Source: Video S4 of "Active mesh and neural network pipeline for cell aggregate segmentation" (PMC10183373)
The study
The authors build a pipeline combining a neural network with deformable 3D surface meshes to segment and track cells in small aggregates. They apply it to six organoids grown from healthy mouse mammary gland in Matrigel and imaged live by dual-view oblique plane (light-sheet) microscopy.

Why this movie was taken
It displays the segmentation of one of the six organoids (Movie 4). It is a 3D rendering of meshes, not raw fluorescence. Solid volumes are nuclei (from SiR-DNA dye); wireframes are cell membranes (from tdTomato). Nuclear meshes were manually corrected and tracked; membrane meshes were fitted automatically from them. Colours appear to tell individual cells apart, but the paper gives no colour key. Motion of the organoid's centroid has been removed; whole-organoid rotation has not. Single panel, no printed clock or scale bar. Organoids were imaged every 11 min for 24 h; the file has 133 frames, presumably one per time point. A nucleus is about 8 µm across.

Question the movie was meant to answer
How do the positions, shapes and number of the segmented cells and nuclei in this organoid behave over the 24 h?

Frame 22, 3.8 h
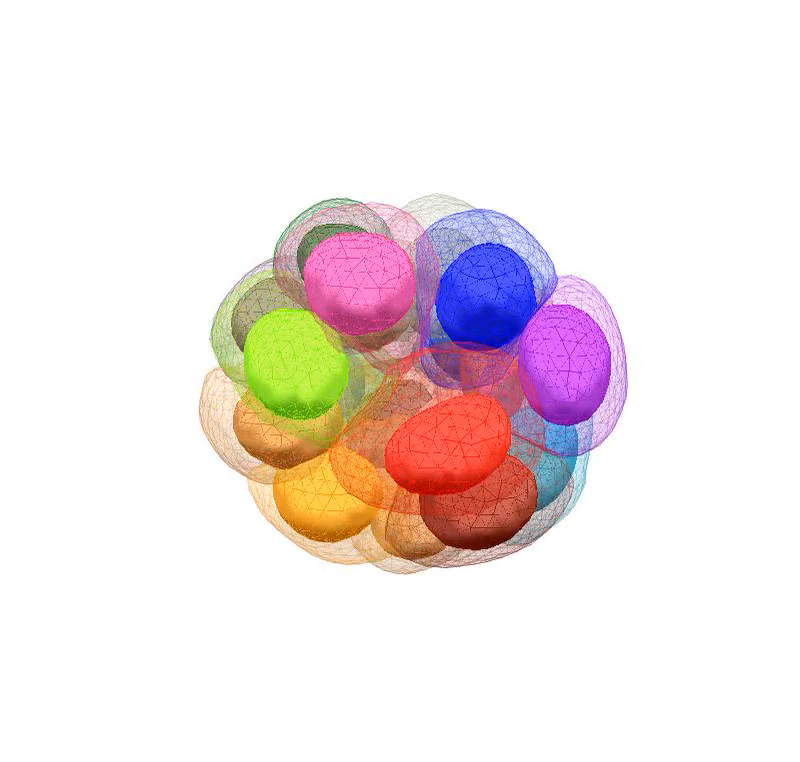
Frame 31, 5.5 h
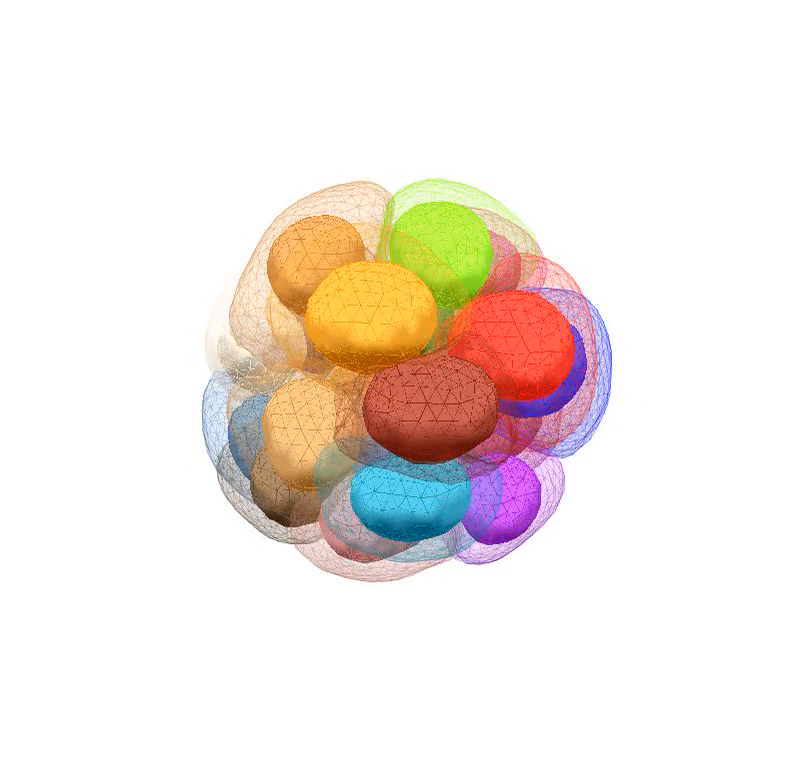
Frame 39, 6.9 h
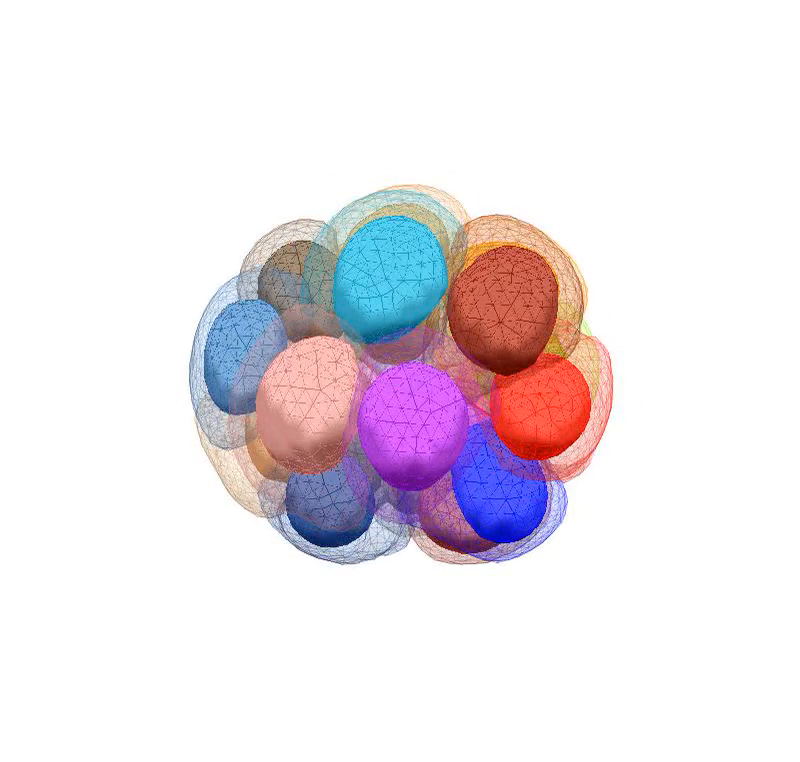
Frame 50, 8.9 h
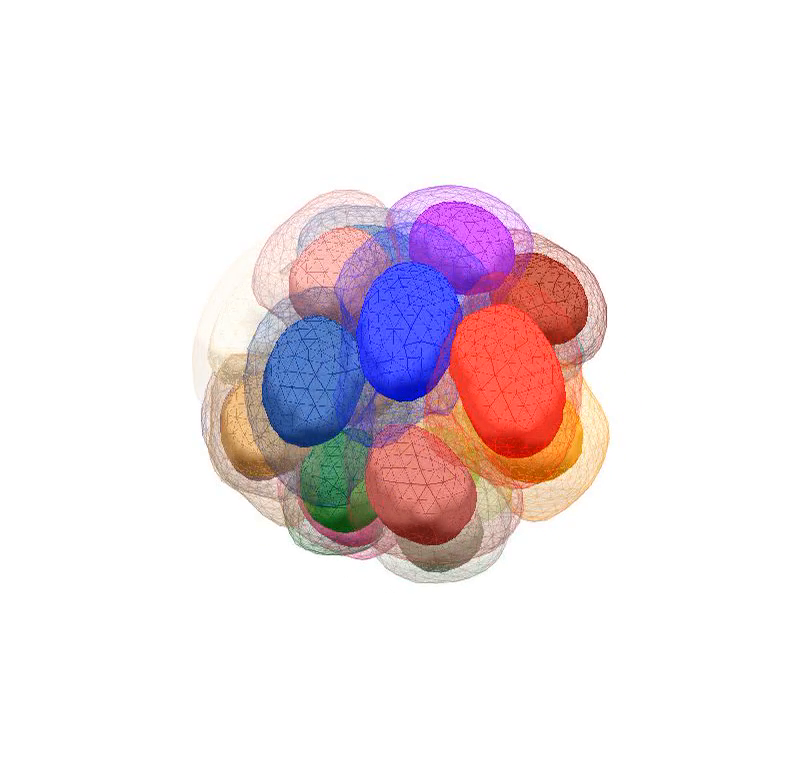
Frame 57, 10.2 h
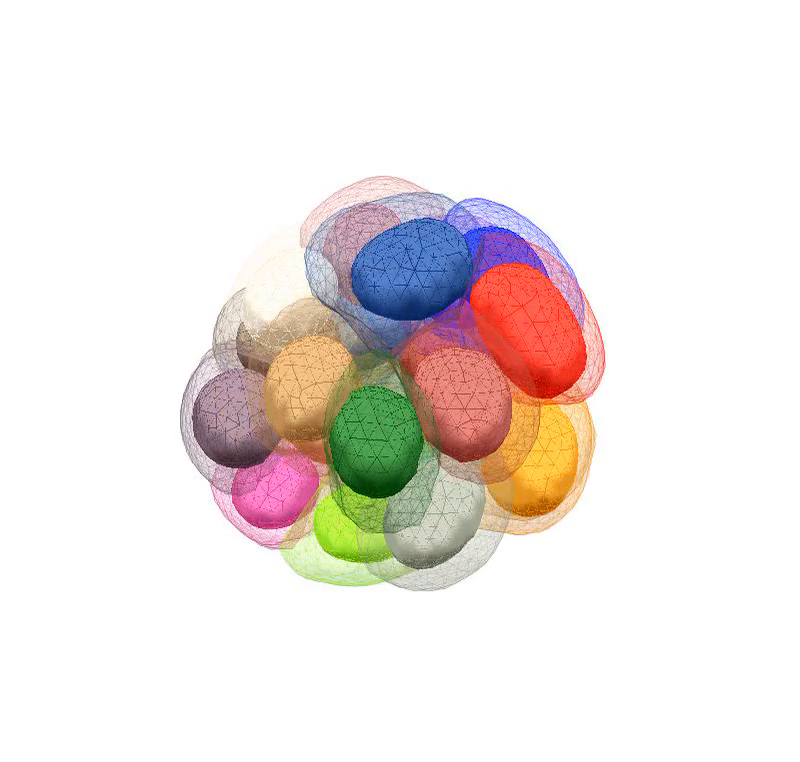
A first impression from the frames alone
Advance may be two-step: membrane fills the gap first, then the nucleus jumps forward. Seen: at 3.8-4.0 h, 8.2 h and 20.4 h a cell's membrane already extends well ahead of a rearward nucleus. By 4.7, 8.9 and 21.1 h that nucleus lies further forward. At 22.9-24.0 h the large lower-front cell shows the later stage: nucleus forward, cytoplasm trailing. The notes described whole cells lagging and catching up. This ordering suggests the nucleus is the late part. Known: in confined migration and in neurons the nucleus can lag and then translocate in jumps. Inference: the relay may be limited by moving nuclei through tight spaces.

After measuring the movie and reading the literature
Nucleus "jumps" not separable from organoid rotation
In a rotating mammary organoid, cell outlines sometimes lie ahead of their nuclei and the gap later narrows, but only one of the three named cells was checked with the rotation removed (it did show the order), and six trackable cells from four organoids showed no common membrane-first, nucleus-second pattern.

The decisive test could not be run: 3D membrane-minus-nucleus offset, rotation removed, aligned to surges and checked in raw tdTomato. What follows is from rendered 2D views.

The reader saw membrane ahead of nucleus in three cells of organoid 4, then the nucleus further forward. Forward membrane is there in 3 of 3. Organoid 4 has 20 cells and rotates, so forward movement across the screen is not movement within the cell. For the red cell the gap is 48,57,53,51,32,45 px over frames 18-28: one closure of 19 px in the named window, reopened by frame 28. For the cyan cell the upward gap falls from 45 to 31 px with almost constant mid-height offset, but its leftward lead closes from about 62 to 22 px. That supports the reader, or reflects the cell turning from flank to front; I could not separate these. For the blue cell the upward gap is about 44 px at 8.2 h and 39 px at 8.9 h, while membrane and nucleus both move over 100 px.

With rotation followed (mmc10), blue, the one named cell checked there, does show front, nucleus, rear order: front 31 px against nucleus about 12 in frames 43-47, then nucleus 57 against front 37 to frame 54, rear retracting from 49. Just before, frames 40-42, they move together. This is the best case for the idea, one cell, with projected centroid offset of 0.75 um or less.

Across six trackable cells in Movies 2-5, two show weak positive long-lag correlation, one is borderline, two show none and one is clearly opposite. A synthetic lagging nucleus gave 0.78-0.91 at lags 1 and 0, the data about zero. The test is noisy and would miss rare events.

The paper makes caution necessary: membrane meshes were automatic and uncorrected, appendages are hard to identify, and centroid error averages 0.5-0.7 um, up to about 2.4 um. Raw sections show outer nuclei, so projected offset varies with view; this alone does not explain cyan's vertical offset. The paper plots nuclear velocity, not nuclear lag.

Membrane-first, nucleus-second movement is established in neurons, and nucleus-limited saltation in confined tumour cells; rotating mammary alveoli are reported to move continuously. Tight-space limitation is untested here. I judge the claim, as a pattern in these cells, most likely (about 60%) rotation, view and mesh noise, leaving about 12% for the single blue-cell case being both real and as described.

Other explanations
(a) General membrane-first, nucleus-late advance, about 8%. For: blue in mmc10; red dip; cyan sideways closing. Against: 6-cell test has no common sign, Movie 2 blue -0.59; blue frames 40-42 move together.
(b) Occasional real front, nucleus, rear cycle, about 20%. For: blue, 1 cell, 31 px front lead gain against 12 px nuclear movement, over several frames. Against: near mesh accuracy, no raw image; Movie 4 red shows a 53 px lateral lead (frame 84) lost two frames later without comparable nuclear movement.
(c) Mesh over-expansion alone, about 10%. For: appendages hard to segment, some sliver-like outlines in Fig 6. Against: blue front moves smoothly over frames.
(d) Nuclear passage through tight spaces as rate limit, about 2%. Untested. Blue's projected nuclear area rises (7.4k to 9.2-10.3k px, frames 46-51), which gives no sign of squeezing but may be view or mesh.

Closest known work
Nearest opened: PMC11790904 (passages): neurons extend a leading process, then translocate the soma, via Tmem63b, Ca2+ and actomyosin. Same two-step idea; differs: neurons, perturbed and quantified.
PMC6627020 (opened): HT1080 cells in confining collagen, speed peaks at nuclear recoil, 'saltatory locomotion'. Differs: single tumour cells.
PMC10903482 (opened): human mammary organoids, SiR-DNA; alveolar cells in continuous nonstop rotation. Same tissue type; differs: no nucleus-membrane timing in the passages read.
PMC4079688 (abstract only): glioma nucleus-cell centroid cross-correlation.
PMC10173786 (abstract only): lamellipodia-like protrusions at epithelial junctions.
Left as new: only a possible single-cell (n=1) instance inside a mammary organoid, unproven.

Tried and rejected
Hue segmentation in S4 failed because translucent meshes blend; first nuclear mask in mmc10 failed, replaced using the narrow nuclear hue; one run returned nothing. Lag test: a synthetic 3-frame lag gives 0.91 at lag 0 and 0.78 at lag 1, data mean -0.04 at lag 1. Limits: synthetic trajectories, not rendered images; shift null computed at lag 1 only and several lags inspected without correction; red masks sometimes split; 2D. It argues against a strong common lag, not a weak or rare one. Violet was first taken as a surge-free control and withdrawn: its motion relative to the organoid was not excluded. 'Gap hardly changes' was narrowed: true for blue's upward gap over 8.2-8.9 h, not for cyan sideways.

